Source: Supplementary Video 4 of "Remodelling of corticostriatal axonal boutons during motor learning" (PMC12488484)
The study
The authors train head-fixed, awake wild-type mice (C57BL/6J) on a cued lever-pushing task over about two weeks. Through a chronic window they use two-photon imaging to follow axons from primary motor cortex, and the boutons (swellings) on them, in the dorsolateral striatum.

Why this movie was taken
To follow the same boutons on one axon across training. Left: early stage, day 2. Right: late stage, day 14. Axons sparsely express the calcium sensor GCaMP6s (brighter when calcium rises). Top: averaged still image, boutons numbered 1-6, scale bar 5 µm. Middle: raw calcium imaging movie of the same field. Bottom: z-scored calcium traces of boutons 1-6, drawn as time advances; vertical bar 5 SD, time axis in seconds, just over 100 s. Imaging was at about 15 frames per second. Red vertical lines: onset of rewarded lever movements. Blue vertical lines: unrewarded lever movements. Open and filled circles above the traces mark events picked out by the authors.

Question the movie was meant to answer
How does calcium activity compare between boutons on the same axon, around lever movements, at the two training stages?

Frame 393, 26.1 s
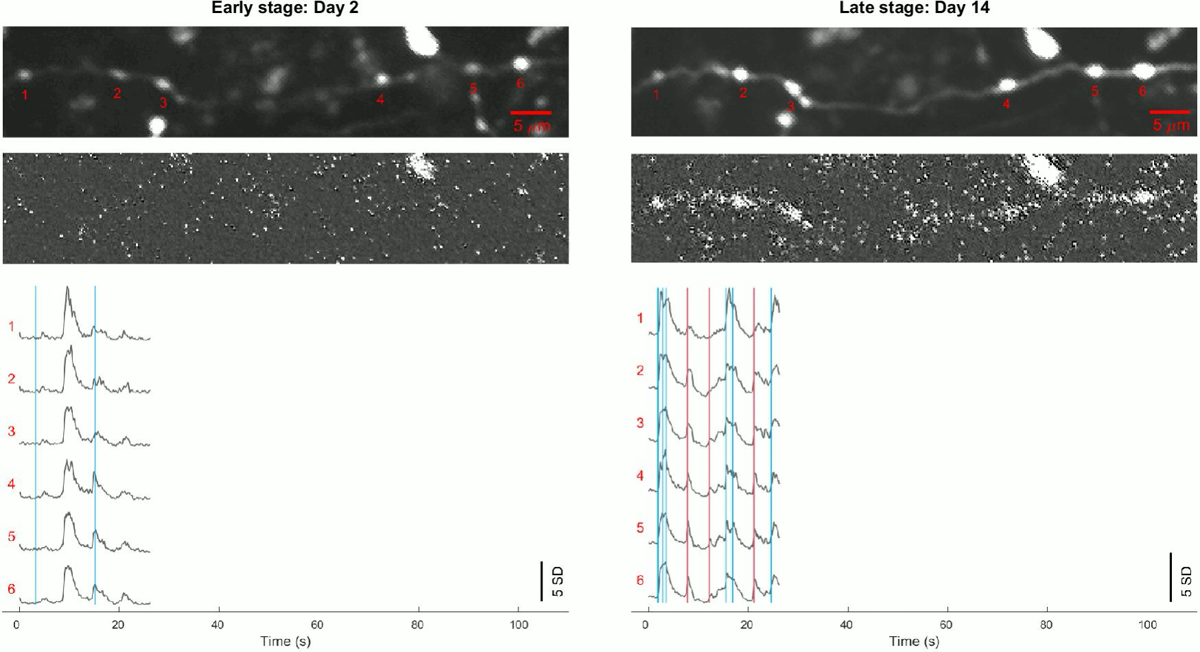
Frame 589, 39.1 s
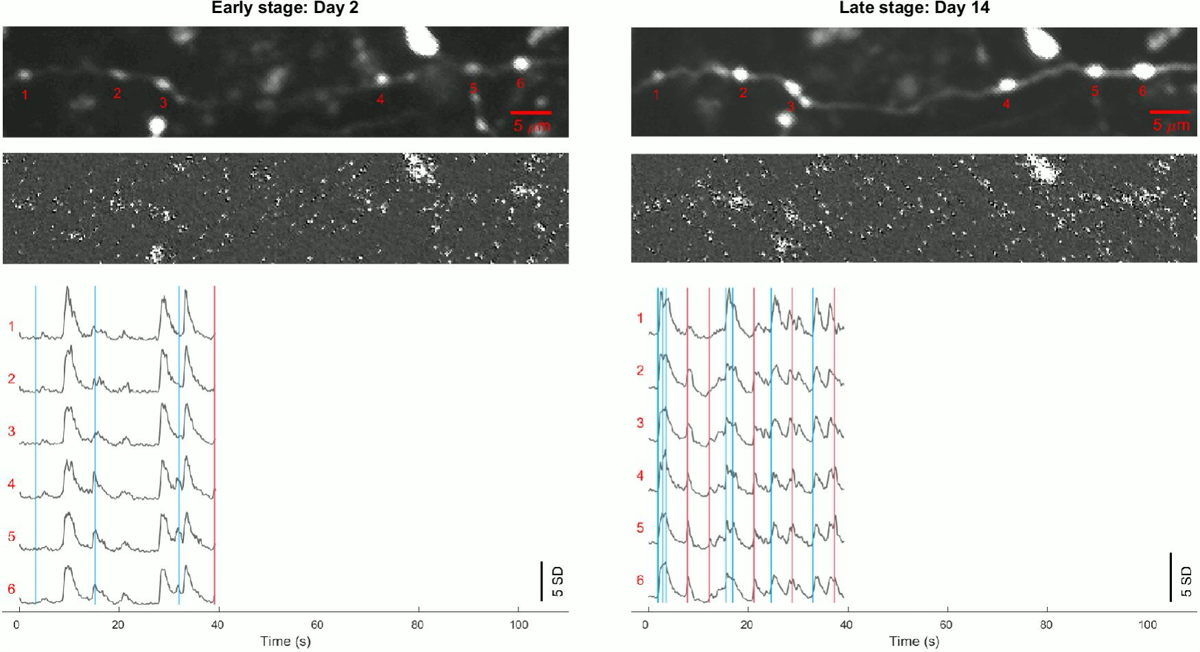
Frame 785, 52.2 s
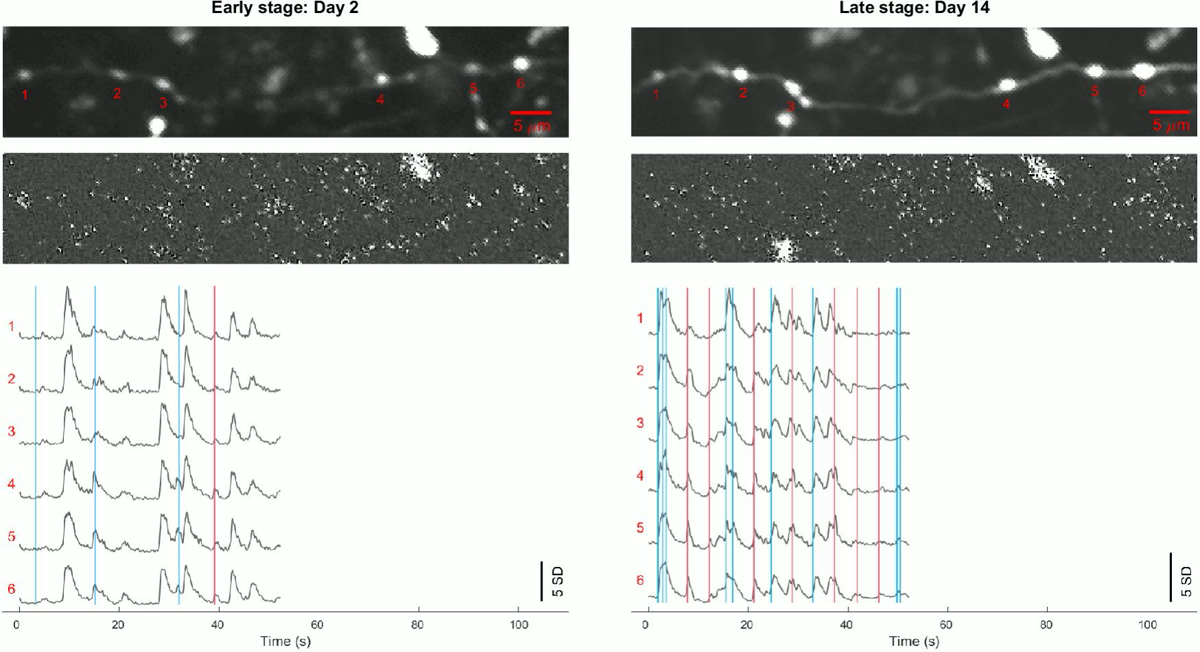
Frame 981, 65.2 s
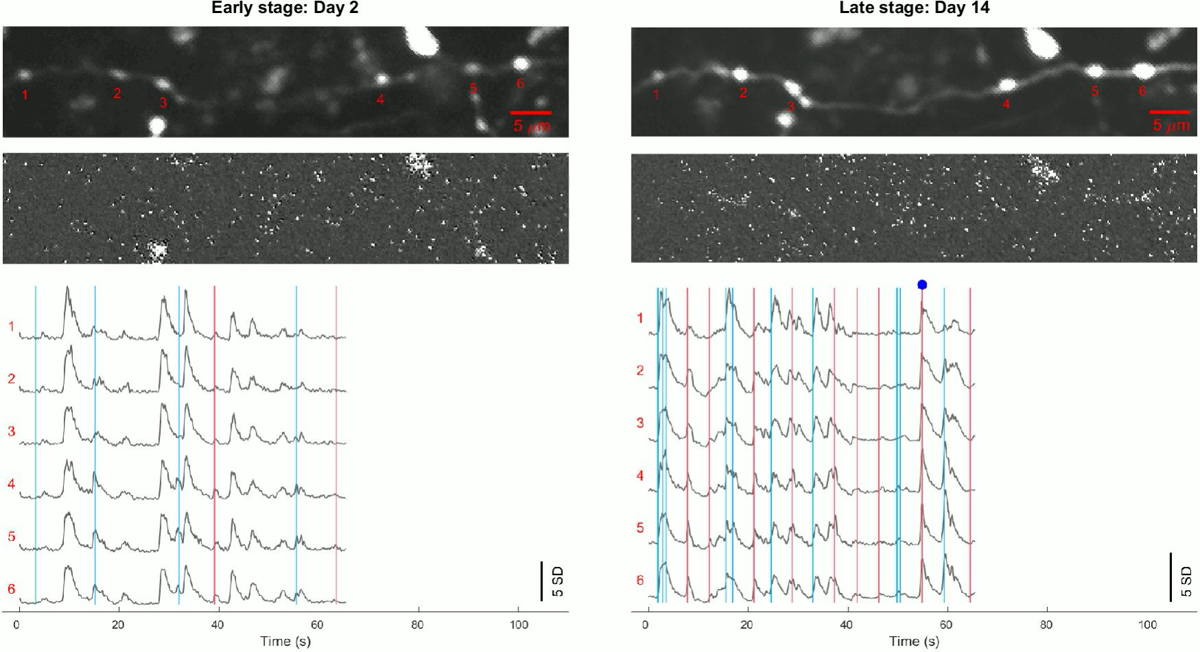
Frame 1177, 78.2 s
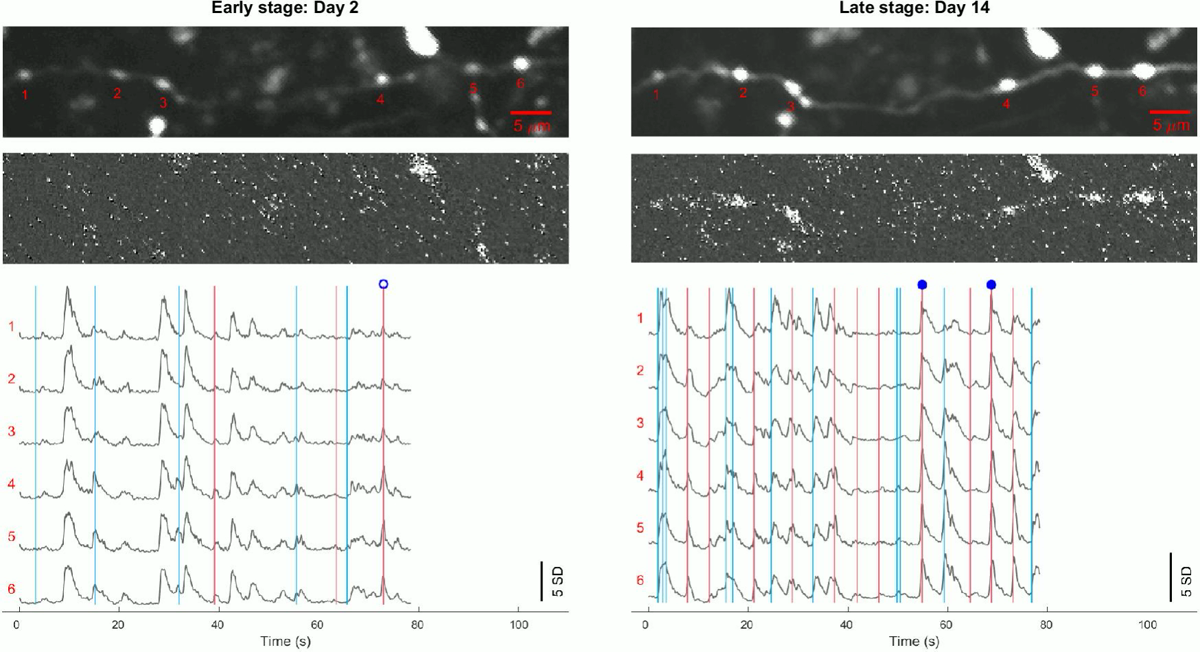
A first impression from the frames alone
The relative weighting of boutons flips during the day 14 recording. Before the silence (about 16, 25, 33 and 36 s) bouton 1 has tall peaks, while bouton 4 has lower ones. After it (about 55, 59, 69 and 73 s) boutons 4-6 have the tall sharp peaks, and bouton 1 is weak near 59, 73 and 77 s. So boutons on one axon seem to change relative gain within a minute, a change that averaging by training day would hide. Day 2 leans the same way, with the clearest 4-6 dominance in the second half, although a milder split already exists near 15 s. Possible causes are slow presynaptic modulation, a change in firing pattern after the pause, or slow focal tilt. Simple loss of focus at bouton 1 fits poorly because it still responds strongly near 69 s.

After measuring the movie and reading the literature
Bouton balance varies by event, no clean flip
Along one mouse motor-cortex axon, swellings at opposite ends take turns being brightest, and this varies mostly from event to event with a spatial pattern that recurs on two days, although one end may also have lost some relative strength partway through the later recording.

The first reader saw bouton 1 tall before the day 14 silence and boutons 4-6 tall after it, and proposed a change of relative gain within a minute. For the chosen events the contrast is real: 4.3 against 2.0 SD at 16 s, 0.5 against 4.7 SD at 59 s.

What cannot be run comes first: no spike trains, axial position, full session or other axons with enough events. One test also came out against my reading. In the z-traces, bouton 1 weakens relative to boutons 2 and 3 after the silence (weight change 0.45 and 0.39, intervals above zero), and a step improves held-out prediction of those two boutons. It is absent on day 2 and not clear in raw core ratios, which are clipped. A partial gain change at bouton 1 therefore stays possible.

A clean flip is not supported. Before the silence 4 of 9 events favour bouton 1 and 3 of 9 favour boutons 4-6; after it 1 of 8 and 5 of 8. The chance of such a difference is about 8%, and a best step placed anywhere gives p=0.23. Bouton 1 is bright again at 92 s with a flat baseline, so simple focus loss is unlikely.

The main account is that events mix two recurring spatial patterns. If only a step existed, one pattern would suffice inside each half. Instead 4 of 4 half-recordings hold a second pattern opposing bouton 1 to boutons 4 and 5, and it agrees in 6 of 6 pairs of halves (cosine 0.75 to 0.98). Weights learned on one day predict the other better than any other bouton order. They are approximate: day 14 second-half weights predict the first half poorly (rank 125 of 720), and day 2 ratios drift with time (p=0.003).

The cause is untested. A static nonlinearity fails on day 14 (28% of bouton 1 left unexplained) but nearly suffices on day 2 (9% against a 5% control). The day 14 axon looks continuous, yet on day 2 the stretch between boutons 3 and 4 is hardly visible, so an overlapping second source is possible. Lever-locking is clear on day 2 and weak on day 14.

The source paper's central claim is event-wise heterogeneity between boutons of one axon (figures). It counts same and unique peaks; the parts opened plot nothing against time in session. What is left is one axon's recurring pattern and an uncertain partial weight change. I score it low.

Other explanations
1. Slow or stepwise presynaptic gain change: as the sole account about 5%; as a smaller addition at bouton 1 on day 14 about 30%. For: weight changes of 0.45 and 0.39 with intervals above zero, pre/post p=0.07-0.08. Against: second pattern inside every half, counter-examples at 8, 21, 38 and 92 s, no matching step on day 2 (bouton 1 weight 0.63/0.64 for bouton 2), no clear change in raw core ratios. Negative undershoots in the z-traces (to about -1.1 SD before and -0.8 after) could bias weights.
2. Focus loss, tilt or drift, about 3%. Against: bouton 1 returns to 55 grey levels at 92 s, flat baseline, small lateral shift. Axial tilt untested.
3. One spike train with saturating or slower boutons: may contribute. On day 14 any monotone function of boutons 4-6 leaves 28% of bouton 1 variance and a 4-s filter 25% in-sample, against 6% for bouton 5 from bouton 6; on day 2 only 9% against 5%, so there it is nearly enough. Event width correlates weakly (rho 0.38, p=0.13). Change of firing pattern after the pause cannot be tested without spikes.
4. Second axon or out-of-focus signal at boutons 4-6, about 25% as the physical cause of the second pattern. For: on day 2 shaft 3-4 is almost invisible and another process meets bouton 4; on day 14 shaft 3-4 rises 4.7 grey levels at 59/73 s versus 12.5 at 16/25/33 s. Against: continuous day 14 axon, and 59/73 s events also light boutons 2 and 3.
5. Z-scoring rescales a whole trace and cannot alone reverse ratios between events.

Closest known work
Nearest: PMC12488484 (source, opened), same axon and heterogeneity between its boutons; differs in counting same/unique peaks rather than graded shares or change within a session. What is left as new is only the recurrence of one graded spatial pattern on two days of one axon and a possible partial weight change at bouton 1.
PMC11195117 (preprint, passages opened): "localized additions or failures of activities at discrete axonal boutons"; same difference.
PMC10616905 (Drosophila Kenyon cells, passages opened): sibling boutons on one axon change in different directions after odour-dopamine pairing; a true change after an intervention, unlike here.
PMC6664352 (review, passages opened): more than tenfold variation in single-spike calcium across boutons of one neuron; static differences alone cannot reverse ratios.
PMC11976267, PMC11451734 (abstracts only): nicotinic/GABA-A control of striatal dopamine axons, a possible mechanism in another axon type.

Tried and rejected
Step as sole account (rejected as sole, a partial step at bouton 1 is not excluded). Focus/lateral drift (20, 21). Static nonlinearity and 4-s filter (28; rejected for day 14, nearly sufficient on day 2). Event width (19) and lever-locking (24) as sole drivers. The first digitisation (6) jumped between traces and a check failed; both discarded. Video 3 digitisation (29) mis-tracked some traces, so only the visible pattern is used. The 4-5 shaft window (21) is contaminated and ignored. Could not run: spike trains, axial position, full session, more axons.

